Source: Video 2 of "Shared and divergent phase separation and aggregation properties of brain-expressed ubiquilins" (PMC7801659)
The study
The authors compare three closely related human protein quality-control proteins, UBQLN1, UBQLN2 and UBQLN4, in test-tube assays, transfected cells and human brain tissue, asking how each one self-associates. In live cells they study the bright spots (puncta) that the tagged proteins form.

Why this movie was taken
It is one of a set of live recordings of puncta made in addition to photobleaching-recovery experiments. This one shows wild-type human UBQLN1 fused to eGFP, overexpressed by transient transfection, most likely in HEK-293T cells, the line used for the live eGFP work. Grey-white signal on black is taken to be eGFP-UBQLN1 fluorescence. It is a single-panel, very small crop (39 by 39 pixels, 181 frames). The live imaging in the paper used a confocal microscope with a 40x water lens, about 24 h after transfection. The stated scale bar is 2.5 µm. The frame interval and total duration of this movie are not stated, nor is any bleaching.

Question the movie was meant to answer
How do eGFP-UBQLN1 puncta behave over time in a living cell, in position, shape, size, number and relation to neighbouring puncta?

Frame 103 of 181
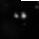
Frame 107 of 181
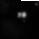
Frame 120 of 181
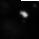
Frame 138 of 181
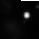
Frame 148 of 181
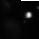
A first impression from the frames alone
Slow, stop-start coalescence: contact, bridge, bent rod, renewed lobe, then rounding. Seen: the signals join at frames 104-107 with two peaks. The body is a lopsided dumbbell at 109-114, a tilted rod at 119, bent at 120, hook-shaped with a dim lobe at 124, head-and-tail at 129, and compact from about 131-134. My earlier measurement found that the joined body carried the summed signal of both puncta. Established: a simple liquid droplet should relax steadily toward a sphere after its neck forms. Inference: the halting course of about 25 frames suggests a viscous or partly gelled UBQLN1 assembly, or fusion opposed by cytoplasmic pulling. The frame interval is unknown, so no physical rate follows.

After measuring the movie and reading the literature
Two protein droplets touch, stall, re-stretch, then merge
In one merger recorded in a living cell, two UBQLN1 droplets join, stay a lopsided pair for about 20 frames, briefly lengthen again, and then look like one round droplet within about six frames; why they do so is untested.

Two bright UBQLN1 spots meet in this clip and end as one: one merger, so every detail below rests on a single event. Its cause is untested, because depth, time per frame, mixing of contents and effects of cell forces cannot be measured from these files.

The first reader's description holds. Fitting two round spots per frame, the centres close from 8.7 pixels at frame 101 to 3.8 at 109, stay at 3.8-4.0 for seven frames, shorten to about 3.3, lengthen to 5.0 at frame 124, then collapse, with no second spot worth fitting from 131. Fit error is about 0.1 pixel, so the re-stretch is more than fit noise. No frames are repeated.

A true merger is likely: signal is kept through frame 140 and the spots never part again by 181. Some measurements are less tidy. Signal falls later, size matches the summed volumes only just after merging, and the merged body is briefly lopsided again around 143-149.

The emphasis needs changing. For about 20 frames the aspect ratio has no trend; then apparent rounding takes about six frames, though blur may exaggerate that speed. A gel would not by itself explain re-lengthening. Two ordinary causes could. The smaller spot was stretched to an aspect ratio near 2.2 well before contact; a compacted UBQLN1 body in Movie 1 stretched again to 1.54; and in Movie 8 a UBQLN4 body was drawn out and divided. Alternatively a joined pair tilting in depth would seem to shorten and lengthen; the re-stretched distance stays below the estimated touching distance of 6-7 pixels. Against pure tilt, the steady plateau suggests partial merging. Against pulling, the larger spot stayed fairly round before contact, and no force is visible.

Of four other fusion clips, four end compact, three show a lopsided stage, and one shows a clear later re-stretch, with Movies 4 and 6 uncertain.

The authors caption this movie as fusion and mention it in one sentence; passages I read do not analyse its course. Their photobleaching gives UBQLN1 the fastest recovery, leaning against a gel but from much larger puncta. The nearest known case I opened is nucleolar fusion, with a long two-lobed stage in viscous surroundings; viscoelastic fusion is measured in vitro. What remains new is small: a plateau and brief re-lengthening in one UBQLN1 merger. The gel reading is undecided and not preferred.

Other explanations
1. Viscous or partly gelled UBQLN1 (first reader's main reading), about 20%. For: two-lobed for about 20 frames; plateau at 3.9 px; nucleoli and viscoelastic droplets show slow fusion. Against: apparent final rounding in about six frames (but blur may exaggerate this); Movie 1 falls from aspect ratio 2.33 to 1.26 in frames 9-13, though its three bodies were already joined above threshold from frame 4; UBQLN1 has the fastest FRAP recovery of the three proteins (Fig 5c), measured on much larger puncta. Stiffness alone does not give re-extension; elasticity plus pulling could.
2. Lightly joined or docked pair tilting until about 125, then merger: about 30% (part of the best explanation). For: lobe share nearly kept to 125. Against: the steady 3.9 px plateau; mixing untestable.
3. Overlap in projection only, never fused: about 5%. Against: about 50 frames without re-separation and signal kept to 140. For: brief lopsidedness at 143-149, later fall in signal.
4. Scan distortion, motion during a scan, or compression causing the re-extension: about 8%. Against: five consecutive frames, 1.6 px. Untested: whether nearby dim spots distort in the same frames.
5. Another punctum supplying the renewed lobe: about 2%. By eye the dim neighbours remain separate.

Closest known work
Nearest opened: PMC6879204, human nucleoli (passages): two-lobed neck stage after touch and very slow rounding, timed by viscous surroundings. Same: prolonged two-lobed stage. Differs: nuclear, hours, and described as neck growth, with no re-extension in the passages read. Left as new: one cytoplasmic UBQLN1 merger with a measured plateau and brief re-lengthening.
PMC7801659 (source): same event captioned as fusion; no course.
PMC8514506 (passages): viscoelastic shear relaxation governs fusion speed in vitro; not cells, not ubiquilin.
PMC7946874 (passages): viscous Hes puncta with limited fusion; nuclear, tied to DNA.
PMC10191439 (passages): live stress granules are viscoelastic and irregular in shape; not a fusion study.
PMC10933299 (passages): UBQLN2 mutant puncta; no matching fusion course found.
PMC8811844 (search abstract only): arrested coalescence of FUS in vitro.

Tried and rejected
Repeated or spliced frames: none. Fit noise as the cause of re-extension: rejected by resampling. Signal loss across the merger: not seen between 101 and 140, but signal falls clearly after about 147. Volume addition as proof of merger: downgraded, because it holds only at 131-142 and depends on fit window and assumed PSF. Lobe flux as a measure of material transfer: abandoned below about 3.5 px separation. Rates across movies: abandoned, no frame interval. Aspect ratios in Movies 3 and 4: weak, dim puncta of few pixels. Not run: distortion test on neighbouring dim spots; Movies 5 and 7.

